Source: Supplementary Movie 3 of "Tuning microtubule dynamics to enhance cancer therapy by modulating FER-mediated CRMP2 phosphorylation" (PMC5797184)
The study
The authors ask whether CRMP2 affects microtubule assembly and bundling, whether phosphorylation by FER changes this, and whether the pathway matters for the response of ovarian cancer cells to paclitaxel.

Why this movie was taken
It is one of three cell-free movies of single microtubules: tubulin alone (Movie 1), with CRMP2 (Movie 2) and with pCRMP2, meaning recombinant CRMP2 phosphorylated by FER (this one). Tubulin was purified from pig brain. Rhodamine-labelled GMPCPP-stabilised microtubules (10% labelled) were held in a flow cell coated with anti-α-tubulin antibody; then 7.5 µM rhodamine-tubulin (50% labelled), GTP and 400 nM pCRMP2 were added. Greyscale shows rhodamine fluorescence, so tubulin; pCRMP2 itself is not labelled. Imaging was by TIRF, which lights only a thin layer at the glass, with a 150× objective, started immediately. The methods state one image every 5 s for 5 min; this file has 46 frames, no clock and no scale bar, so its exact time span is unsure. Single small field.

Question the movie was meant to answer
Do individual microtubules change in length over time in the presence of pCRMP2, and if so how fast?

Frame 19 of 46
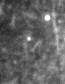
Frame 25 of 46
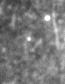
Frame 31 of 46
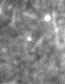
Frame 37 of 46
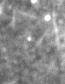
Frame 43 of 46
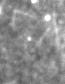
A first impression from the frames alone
New lattice is not brighter than the seeds, although it should carry about five times the label. The background gives 10% labelled seeds and 50% labelled free tubulin, so polymer added after the start should be clearly brighter. In the frames every extension is about as bright as, or fainter than, the filament body. The central extension at frames 29-31 is a thin, faint line. My notes saw no bright/dim boundary at the start but did not follow this up once growth was obvious. Untethered new lattice may fluctuate above the brightest part of the evanescent field, the tips may be tapered or incomplete, or bleaching and display scaling may hide the step. Otherwise some apparent growth is dim, pre-existing filament settling or sliding into the TIRF layer. The last option would weaken the growth reading on which the pCRMP2 conclusion rests.

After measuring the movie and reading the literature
New microtubule ends match seeds; likely labelling mismatch
In all seven new microtubule stretches measured, over three movies including tubulin alone, new polymer was about as bright as or dimmer than the starting piece, so the stated five-fold label difference is not visible; the cause is untested, but most stretches behave like real growth.

The cause cannot be tested here: there is no raw linear data, no second seed colour and no measured dye-to-tubulin ratio. What can be tested is whether new polymer is brighter than seed, and whether its ends behave like growth.

Seeds were said to carry 10% labelled tubulin and the free tubulin 50%, so new polymer should be about five times brighter. In 0 of 7 new stretches, on six filaments in three movies, was it even twice as bright. Movie 3 gives 0.65 (central), 1.03 and 1.05 (oblique, two ends) and about 0.93 (long microtubule). Tubulin alone gives 1.02 and 0.98, CRMP2 0.87. In the three stretches where I injected a two-fold step it was recovered as 1.98-2.00. Moving the windows or undoing an assumed display gamma leaves ratios between 0.61 and 1.26. The central value is soft, 0.65 to 0.89 depending on the seed window. Because both control stretches show the same, pCRMP2 is not needed to explain it.

The first reader feared that old filaments were settling onto the glass. Evidence mostly favours growth: 6 of 6 fitted fronts advance, the oblique filament extends at both ends, the central one more than doubles in length and signal, and the long microtubule's new stretch disappears again after frame 19, as unstable polymer would. Some measurements go the other way. The central filament stalls until about frame 20, its base brightens and fades, its interior peak drifts 3 px along the growth direction, and its rear end appears 3 px further in for a while before returning. Single-front speeds of 0.28-1.19 µm/min scatter wider than the plotted means. So settling is unlikely for the set and less firmly excluded for the central filament.

Bleaching works in the wrong direction, though I could not isolate it. Loss of height is poorly matched by the flat Movie 1 extension, and methylcellulose was present, but height was not measured.

By inference, seed and free tubulin had similar effective label. Misstated ratio, differing dye load and quenching remain open; Methods and legend describe the seed label differently.

Supplementary Fig. 1d, the figure for this experiment, shows the same frames without remark. The nearest paper opened, PMC5587665, ran a similar CRMP2 assay with seeds as the richer part. What is left as new is a technical footnote: in these movies seed boundaries cannot be read from brightness, while rates from total length do not need them.

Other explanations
(a) Dim old filament settling or sliding into the lit layer: about 8% for the set, 15% for the central filament. For: the late start, bright base, 3-px interior drift and temporary rear shift just listed; loss of the long extension after frame 19 could also be lift-off. Against: six advancing fronts, two-ended extension, gain in length and signal. No second colour, so not excluded. 
(b) New lattice lifted off the glass: about 8% as sole cause; it may explain part of the 0.65. Against: the Movie 1 oblique extension is flat to near its tip, and 0.5% methylcellulose was in the buffer. Height was not measured. 
(c) Bleaching: under 3%. It dims older seed more and would enlarge the step. This is an argument of direction only: bleaching was not isolated, since the Movie 3 dim spot goes 76, 111, 79 and Movie 1 changes focus. 
(d) Display scaling: about 4%. Offset and gain cancel; gamma 0.5-2.2 leaves every tested ratio at or below 1.22; x5 would clip. An arbitrary nonlinear map is untested. 
(e) Frame-1 filaments already mostly new lattice on dim or invisible seeds: about 7%. No five-fold dim core is seen, but an unlabelled seed would be hidden.

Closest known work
Nearest: PMC5587665 (opened, passages). Same assay type: CRMP2, TMR-labelled GMPCPP seeds (unlabelled:labelled 10:1), free tubulin 30:1, TIRF; CRMP2 raised growth from 5.4 to 9.0 nm/s. Differs: seeds are the richer part, no pCRMP2, no brightness anomaly in the passages read. PMC2761489 (opened, passages): 11% rhodamine seeds, 25% free tubulin; two microtubule populations told apart by rhodamine ratio; seed/extension rhodamine ratio not found. PMC3260198 (opened, passages): 15% rhodamine seeds, extensions in another colour. PMC4933209 (opened, passages): label-free dynamics. Left as new: only the measured mismatch in these three movies, a technical point.

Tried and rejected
Looked for a bright/dim boundary inside frame-1 filaments: none five-fold. Drift: about 1 px or less in Movies 1 and 3, 1-1.5 px in Movie 2; corrected. Clipping, gamma, window placement and fresh-lattice checks did not bring back a step. Bleaching could not be isolated. Movie 1 frames about 32-38 are out of focus and excluded from ratios. Movie 2 has uneven background and a widening tip; weaker evidence. Ridge-angle test of the central filament was too noisy. The Movie 1 oblique interior-feature check returned the window edge at every time and is not counted. Searches on quenching and labelled-tubulin incorporation returned nothing usable.

